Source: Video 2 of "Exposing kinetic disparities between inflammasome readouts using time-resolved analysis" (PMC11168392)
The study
The authors use a human macrophage model, THP-1-ASC-GFP cells differentiated with PMA and primed with LPS for 4 h. They trigger the NLRP3 inflammasome with ATP, MSU or nigericin and follow ASC-specks, IL-1β and IL-18 release, LDH leakage and cell shape over time.

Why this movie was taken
It is the live-imaging example for one trigger, 100 μg/mL MSU. The cells carry the inflammasome adaptor ASC fused to GFP; ASC-specks are imaged by their GFP fluorescence. Panel A (left) appears to be GFP (green) over brightfield and panel B (right) the GFP channel alone in grey; the paper does not describe the panels. Widefield imaging with a 10× objective, 37 °C, 5 % CO2, one image every 30 min for 21 h; the printed clock runs from 00:00 to 21:00 (h:min). A scale bar is at lower right in B; its value is not legible here.

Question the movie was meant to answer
Do ASC-GFP specks appear after MSU is added, when and in how many cells, and what do the cells look like over time?

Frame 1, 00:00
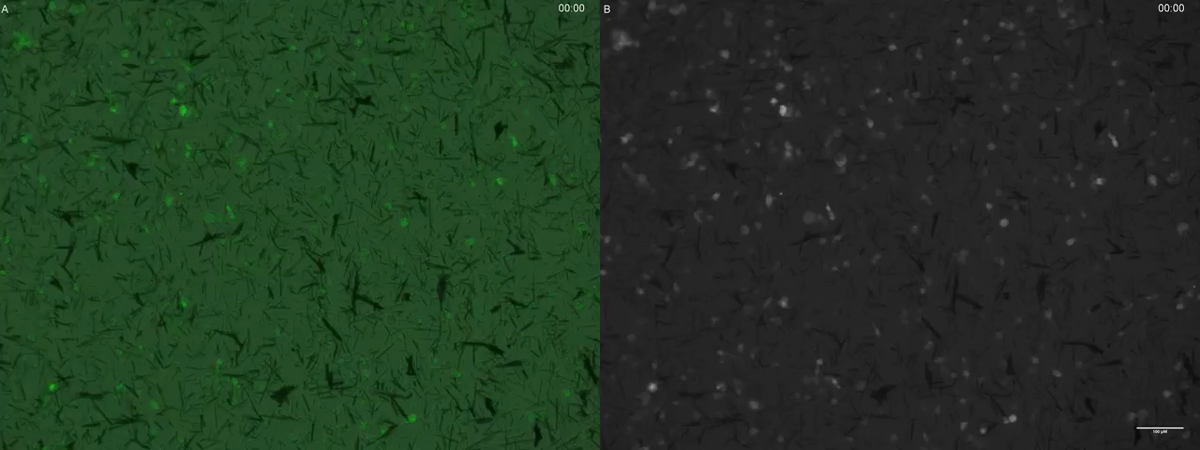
These are human THP-1 macrophages confronted with monosodium urate (MSU), the crystal that drives gout. PMA has made them adherent and phagocytic, and LPS priming raises NLRP3 and pro-IL-1β. In macrophages generally, engulfed urate needles damage lysosomes and cause potassium efflux, which activates NLRP3. NLRP3 then seeds ASC, which polymerises within minutes and collapses the cytosolic pool into usually one micrometre-sized speck per cell. The speck activates caspase-1, which matures IL-1β and IL-18 and cleaves gasdermin D, so the membrane may become porous and leak LDH. Uptake has to come first, so the crystal response is expected to be slower and less synchronous than the response to nigericin. The movie asks when, and in how many cells, ASC makes this switch.

At the start most visible cells appear to be in the unassembled state: ASC-GFP fills small, mostly rounded bodies, with intensity varying widely between cells, probably reflecting uneven reporter expression or priming. One or two point-like signals could be early specks, but a 10× widefield image cannot separate these from debris or compact bright cells. Dark MSU needles, single and bundled, already lie among and across the cells, many longer than a cell is wide. Contact is therefore possible everywhere, but uptake cannot be judged yet.

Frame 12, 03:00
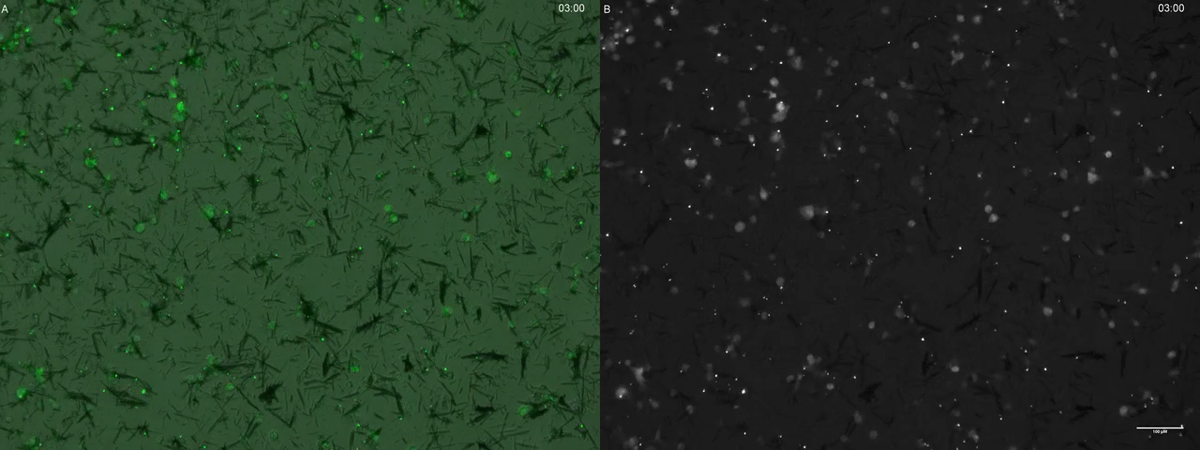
Macrophages across the field are now switching ASC from a dispersed pool into compact specks, and they do so one after another. Fewer than ten bright points at the start become about 30 by 01:00, 75 by 02:00 and 120 by 03:00, so this is the steepest phase of assembly seen so far. The culture shifts by some 10 µm and settles in the first hour, which may help reveal the earliest points, but the rise continues while the cells are steady, so it is real assembly. Several specks stay almost in place for 1.5 h or more with little diffuse GFP around them, as expected if ASC polymerisation has drained the cytosol into a stable aggregate.

The staggered onset fits cells reaching the NLRP3 threshold individually, probably as crystal uptake and lysosomal damage vary. Many brighter cells still hold diffuse ASC, some beside needles, so contact alone has not triggered them. Needles also regroup into clumps, some near cells; macrophages may be pulling them, but drift is possible. Specks alone do not show whether these cells have lysed.

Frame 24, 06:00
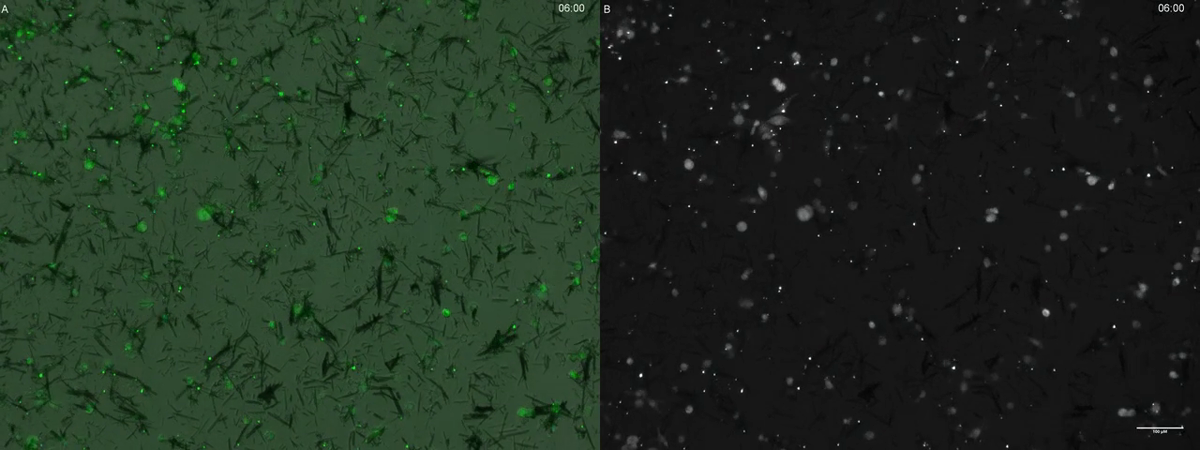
Macrophages are still assembling ASC, but the number of visible specks levels off: it reaches about 140 at 03:30 and barely changes to 06:00. New specks are being balanced by fading ones. Of roughly 140 specks present at 03:00, about 80 keep more than half their signal in place for these three hours, while the others dim or disappear. Uncommitted cells move the opposite way, and their diffuse ASC-GFP brightens. The reporter is driven by an NF-κB promoter (PMC13139490), so LPS-primed living cells are probably still making it.

Crystal handling becomes clear here. Two GFP-positive cells sit beside a bundle of needles that swings toward them from about 03:30 and is packed into a clump around them by 05:00, while most needles nearby barely move. That favours active pulling, probably by actin-driven phagocytic protrusions, over the drift I left open earlier. The smaller, brighter cell at the clump's tip then condenses its ASC into a speck between 05:00 and 05:30. Its partner inside the clump is still diffuse at 05:30 and is only shaded by needles at 06:00. Two cells handling the same crystals therefore reach different outcomes.

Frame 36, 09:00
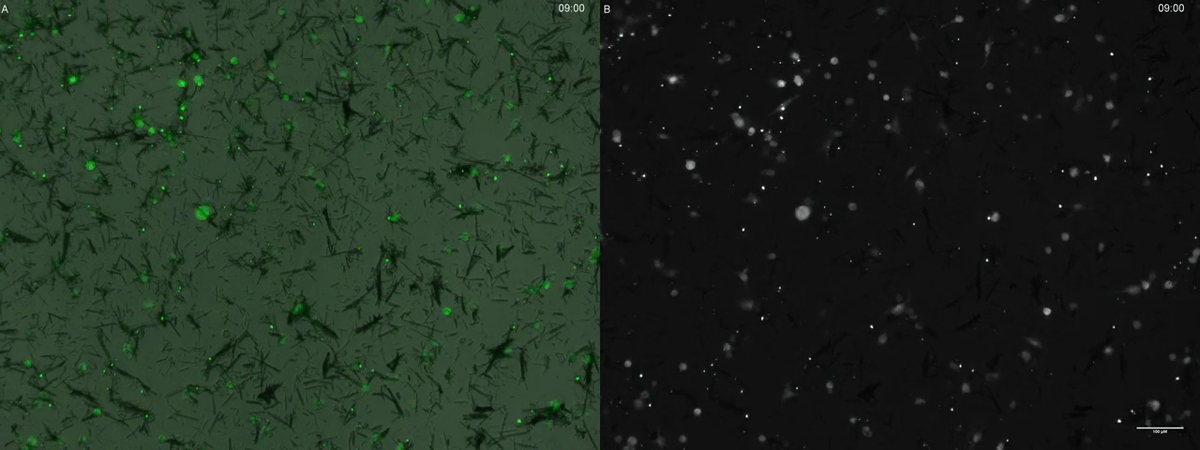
Individual macrophages are still crossing the NLRP3 threshold, and the ASC switch can now be followed in single cells. A large, strongly fluorescent cell beside a dense crystal mass holds dispersed ASC at 07:00; by 07:30 a compact speck sits in its place and stays to 09:00. Assembly is therefore faster than the 30 min sampling, although this cell took seven hours to reach it. The slow, variable step is probably upstream, in crystal uptake and lysosomal damage.

Neighbours need not wait independently. Two bright touching cells, next to a needle mass, both lose their diffuse ASC between 06:30 and 07:00 and leave compact points; a shared crystal load or a signal from one to the other could explain this, or chance. In another touching pair, diffuse since the first hours, one cell becomes a speck by 08:30 while its partner stays diffuse.

Two needle-wrapped cells gain persistent specks at about 07:00 and 08:00, supporting crystal handling before assembly. It is not sufficient: another cell emerges beside a thick bundle that keeps turning, probably under its pull, yet stays diffuse.

Older specks last but fade. Those present at 06:00 typically lose about half their signal by 09:00, while the bright diffuse cells I could follow do not dim. Clearance, disassembly or bleaching without new GFP synthesis could cause this.

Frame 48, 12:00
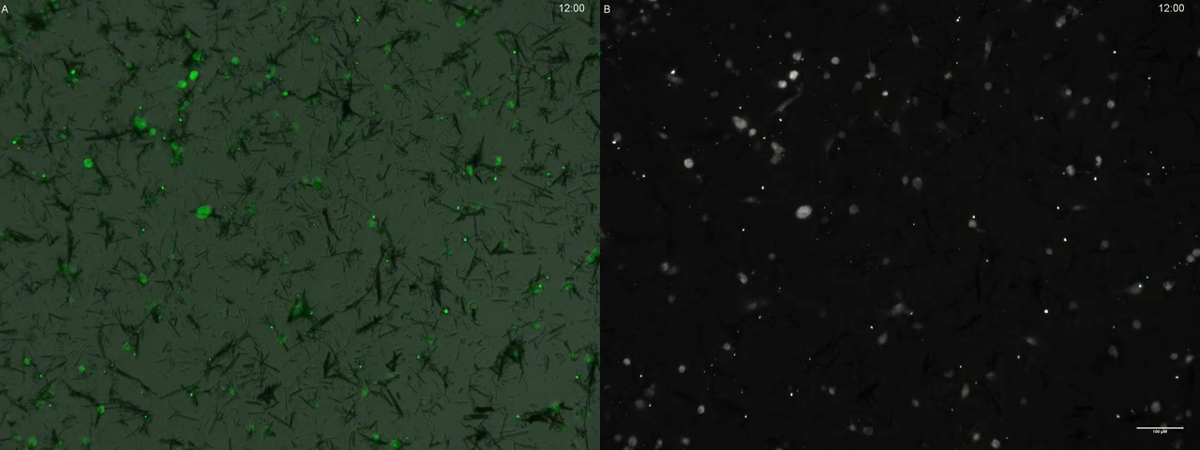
Macrophages are still committing one at a time, nine to twelve hours after contact with MSU, and their ASC switch remains abrupt. A rounded cell with few needles on it keeps dispersed ASC until 10:30, then holds a compact speck with little surrounding GFP from 11:00. A second, fainter cell converts between 11:00 and 11:30, a needle-bearing one between 11:30 and 12:00, and a bright point is compact in another by 09:30. This repeats the slow, variable wait followed by rapid assembly, and suggests that a large visible crystal mass is not required; small internalised needles would probably be missed here.

The pair in which one cell made a speck by 08:30 stays together: the surviving cell moves with its needles and the speck travels at its edge, while its own ASC stays diffuse through 12:00. The speck is most simply the dead or dying partner's, attached to or gripped by the survivor. In other work, macrophages engulf released specks, which can seed new assembly (PMC9174887), but no seeding is seen here. Other cells keep reshaping crystal bundles, and a very large one stays diffuse.

Visible specks fall by about a third over this interval. Specks fade individually, typically to about half, while bright diffuse cells hold their signal, so general dimming is not the main reason. Disassembly, clearance or bleaching of GFP that is no longer replaced remain possible.

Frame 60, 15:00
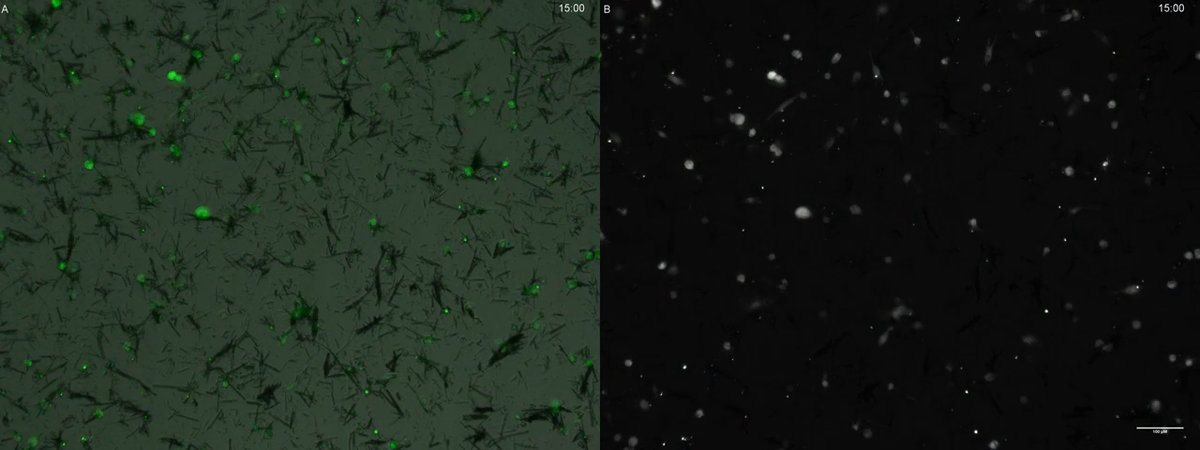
Macrophages are still assembling ASC more than twelve hours after MSU exposure, but the visible conversions are sporadic. An elongated cell lying among needles keeps diffuse ASC at 12:00. By 12:30 a compact speck has replaced most of that signal, and it stays in place through 15:00. A needle-bearing cell that is diffuse until 14:00 holds a speck by 14:30. These late switches fit cells slowly reaching the NLRP3 threshold, probably through continuing lysosomal damage.

The travelling survivor of the earlier pair parts from its partner's speck. At 12:30 the cell has moved away, leaving the speck about a cell width behind, and by 13:00 the bright speck is gone. A much fainter point lies beside the cell at 14:30–15:00 and may be its remnant or another speck. The cell keeps diffuse ASC throughout, so hours of contact with a speck did not trigger it. Another bundle tightens, then swings and spreads by 13:30 with diffuse GFP-positive cells inside it, probably under continued cytoskeletal pulling; the very large cell still stays diffuse.

Losses outpace new specks. Those present at 12:00 typically drop to less than half their signal by 15:00, whereas the diffuse cells I could follow stay equally bright. The fading therefore belongs to the specks, through clearance, disassembly or unreplaced bleached GFP, and visible specks undercount cumulative activation.

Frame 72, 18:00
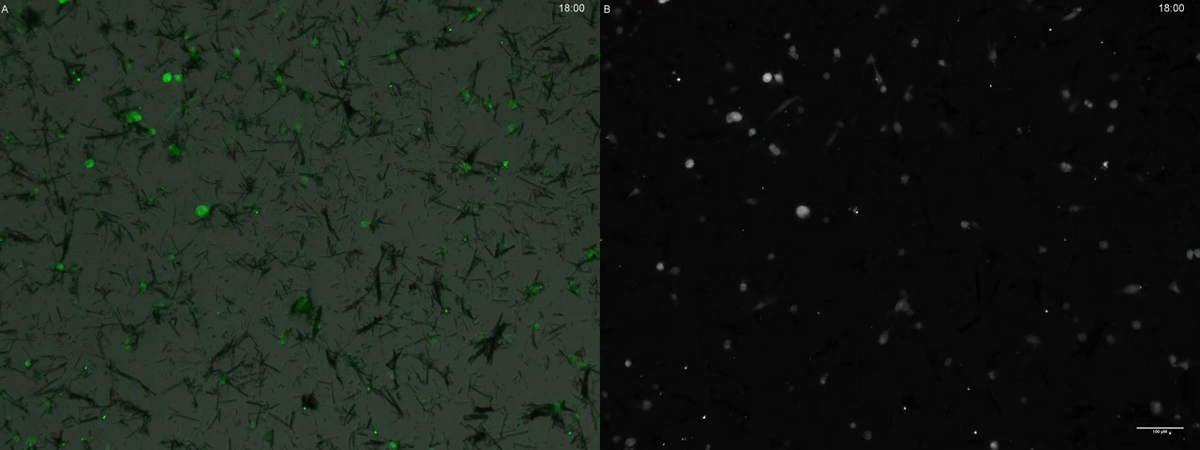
Macrophages are still crossing the NLRP3 threshold 15–18 hours after MSU, so activation has not run out. A spread cell already touching one speck keeps its own ASC diffuse at 15:30 and holds a second, compact speck by 16:00. Another cell turns from diffuse to a speck between 16:00 and 16:30. A faint cell near the very large one behaves differently: smooth at 17:00, it breaks into a ragged body by 17:30 and several bright points by 18:00. That is not the usual single speck; multiple ASC foci or a fragmenting dying cell would both fit.

Crystal handling again precedes activation. A faint diffuse cell meets a loose needle mass, which from about 16:00 moves some tens of micrometres with it and tightens into a dense clump. The cell stays diffuse at the clump's edge to 17:00 and holds a speck there by 17:30. In contrast, two diffuse cells lie on opposite sides of a larger bundle as it opens and turns, and neither condenses ASC, so pulling alone still does not predict commitment.

The very large cell, round and surrounded by fewer needles than before, keeps diffuse ASC, so roundness is not evidence of inflammasome assembly. Visible specks keep declining: those present at 15:00 typically lose about half their signal, while followed diffuse cells change little.

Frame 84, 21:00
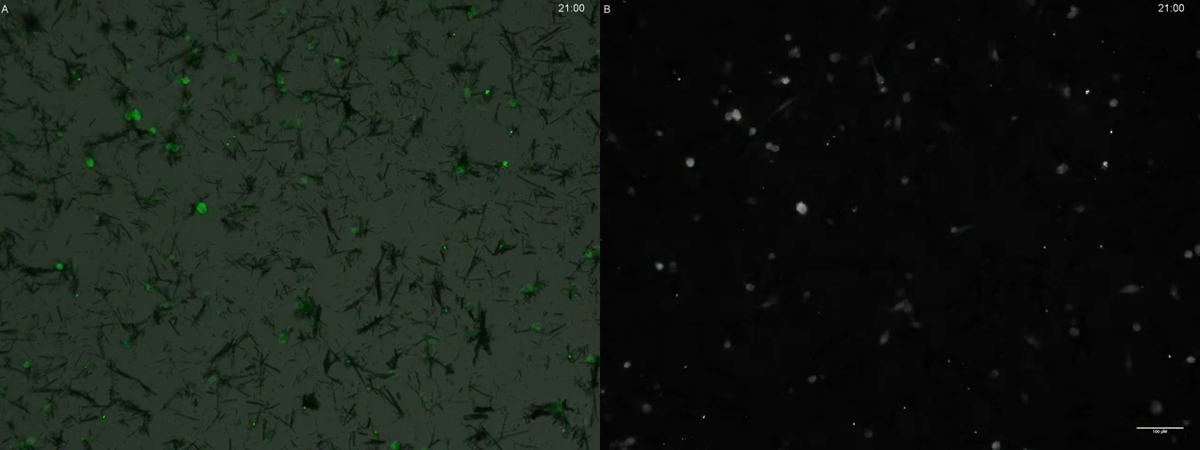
Macrophages are still assembling ASC in the final three hours, so 21 h of MSU has not exhausted the responding pool. Two separate diffuse cells give way to compact specks between 18:00 and 18:30. A restless, needle-bearing cell condenses progressively and is a speck by about 19:30, and a rounded neighbour makes the switch between 19:30 and 20:00. All four specks are still there at 21:00.

A brightly fluorescent cell touching a smaller neighbour loses its diffuse ASC between 19:00 and 19:30, leaving only a faint point that weakens by 21:00, while the neighbour is unchanged. Loss of cytosolic GFP through pyroptotic lysis could explain this, with too little ASC captured to make a bright speck; detachment of the cell is the main alternative. Defocus is unlikely with the neighbour still sharp.

Crystal handling continues without commitment: the travelling cell swings around its needle bundle, still attached, and keeps ASC diffuse, as does the very large cell. The fragments of the cell that broke up by 18:00 fade by 21:00. Older specks fade too: about half of those seen at 18:00 keep more than half their signal in place, the rest dim or vanish, while diffuse cells lose only about a tenth. The end state is mixed, with a few tens of visible specks alongside uncommitted cells.

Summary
LPS-primed macrophages meet MSU needles, and cells that cross the NLRP3 threshold condense their dispersed ASC, usually into one compact speck. Uptake, lysosomal damage and potassium efflux, the upstream steps known from other work, are not visible here. At 00:00 most visible cells hold diffuse ASC-GFP. Bright specks rise from fewer than ten to about 30 at 01:00 and 120 at 03:00, level off near 140 from 03:30 to 06:30, then decline to about 80 at 12:00 and 30 at 21:00. Conversions continue throughout: followed cells switch within one 30 min interval at 07:00–07:30, 10:30–11:00, 12:00–12:30 and as late as 19:30–20:00. The wait varies by many hours while assembly is fast, which puts the variable step upstream of ASC. The decline is a turnover: specks typically lose about half their signal in 3 h, while uncommitted cells brighten early and then stay nearly constant. Cells also pull loose needles into clumps, clearly at 03:30–05:00 and 16:00–17:30. At 21:00 remaining specks coexist with rounded and elongated cells that still hold diffuse ASC.

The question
Largely answered for timing. ASC-GFP specks appear within the first hour after MSU, most of the visible rise comes in the first 3.5 h, and single-cell switches continue to about 20:00. The count at any moment undercounts cumulative activation because early specks fade. A follow-up study of the same model likewise finds MSU specks forming over a spread of times, with a median lifetime of 4.5 h (PMC13139490). The fraction of responding cells cannot be given, because weak cells are hard to count and needles hide others. Cells cluster with needles, round up, elongate or stay diffuse, but membrane rupture is not reported. In the crystal-free companion Video 1, bright compact points stay at about 10–30 for 21 h; imaging and handling alone are therefore unlikely to produce the MSU wave, although brightness scaling differs and it is not an untreated control. In Video 3, also crystal-free and probably nigericin, about 100 specks appear by 00:30 and nearly all diffuse signal is gone by 03:00, so the MSU response is slower and less complete.

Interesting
1. Specks fade while diffuse cells do not. General dimming or defocus would affect both, so the fading belongs to the specks. Clearance, disassembly or bleaching in dead cells that make no new GFP could cause it; living cells can replace theirs through the NF-κB-driven reporter (PMC13139490). Confidence in the difference is good, though few diffuse cells could be followed. Vary the exposure interval and add a membrane-integrity dye: bleaching should scale with exposures, clearance with time.

2. One of two touching cells becomes a speck at 08:00–08:30, and the survivor carries that speck at its edge for four hours, leaves it at 12:30, and stays diffuse to 21:00. Contact with a neighbour's speck was therefore not enough to trigger it. In another touching pair both cells convert at 06:30–07:00. These are single cases. Mix ASC-GFP donors with ASC-mCherry recipients and ask whether captured specks seed new assembly.

3. Crystal packing and commitment are separable: two cells in one clump diverge at 05:30, two others flank a turning bundle without specks, and a cell with few visible needles switches. A very large cell, or tight group, also stays diffuse to 21:00. Lysosomal resilience or low NLRP3 could explain this. Confidence is moderate, since internalised needles are unseen. Image lysosomal galectin-3 with labelled MSU, then add nigericin to non-responders.

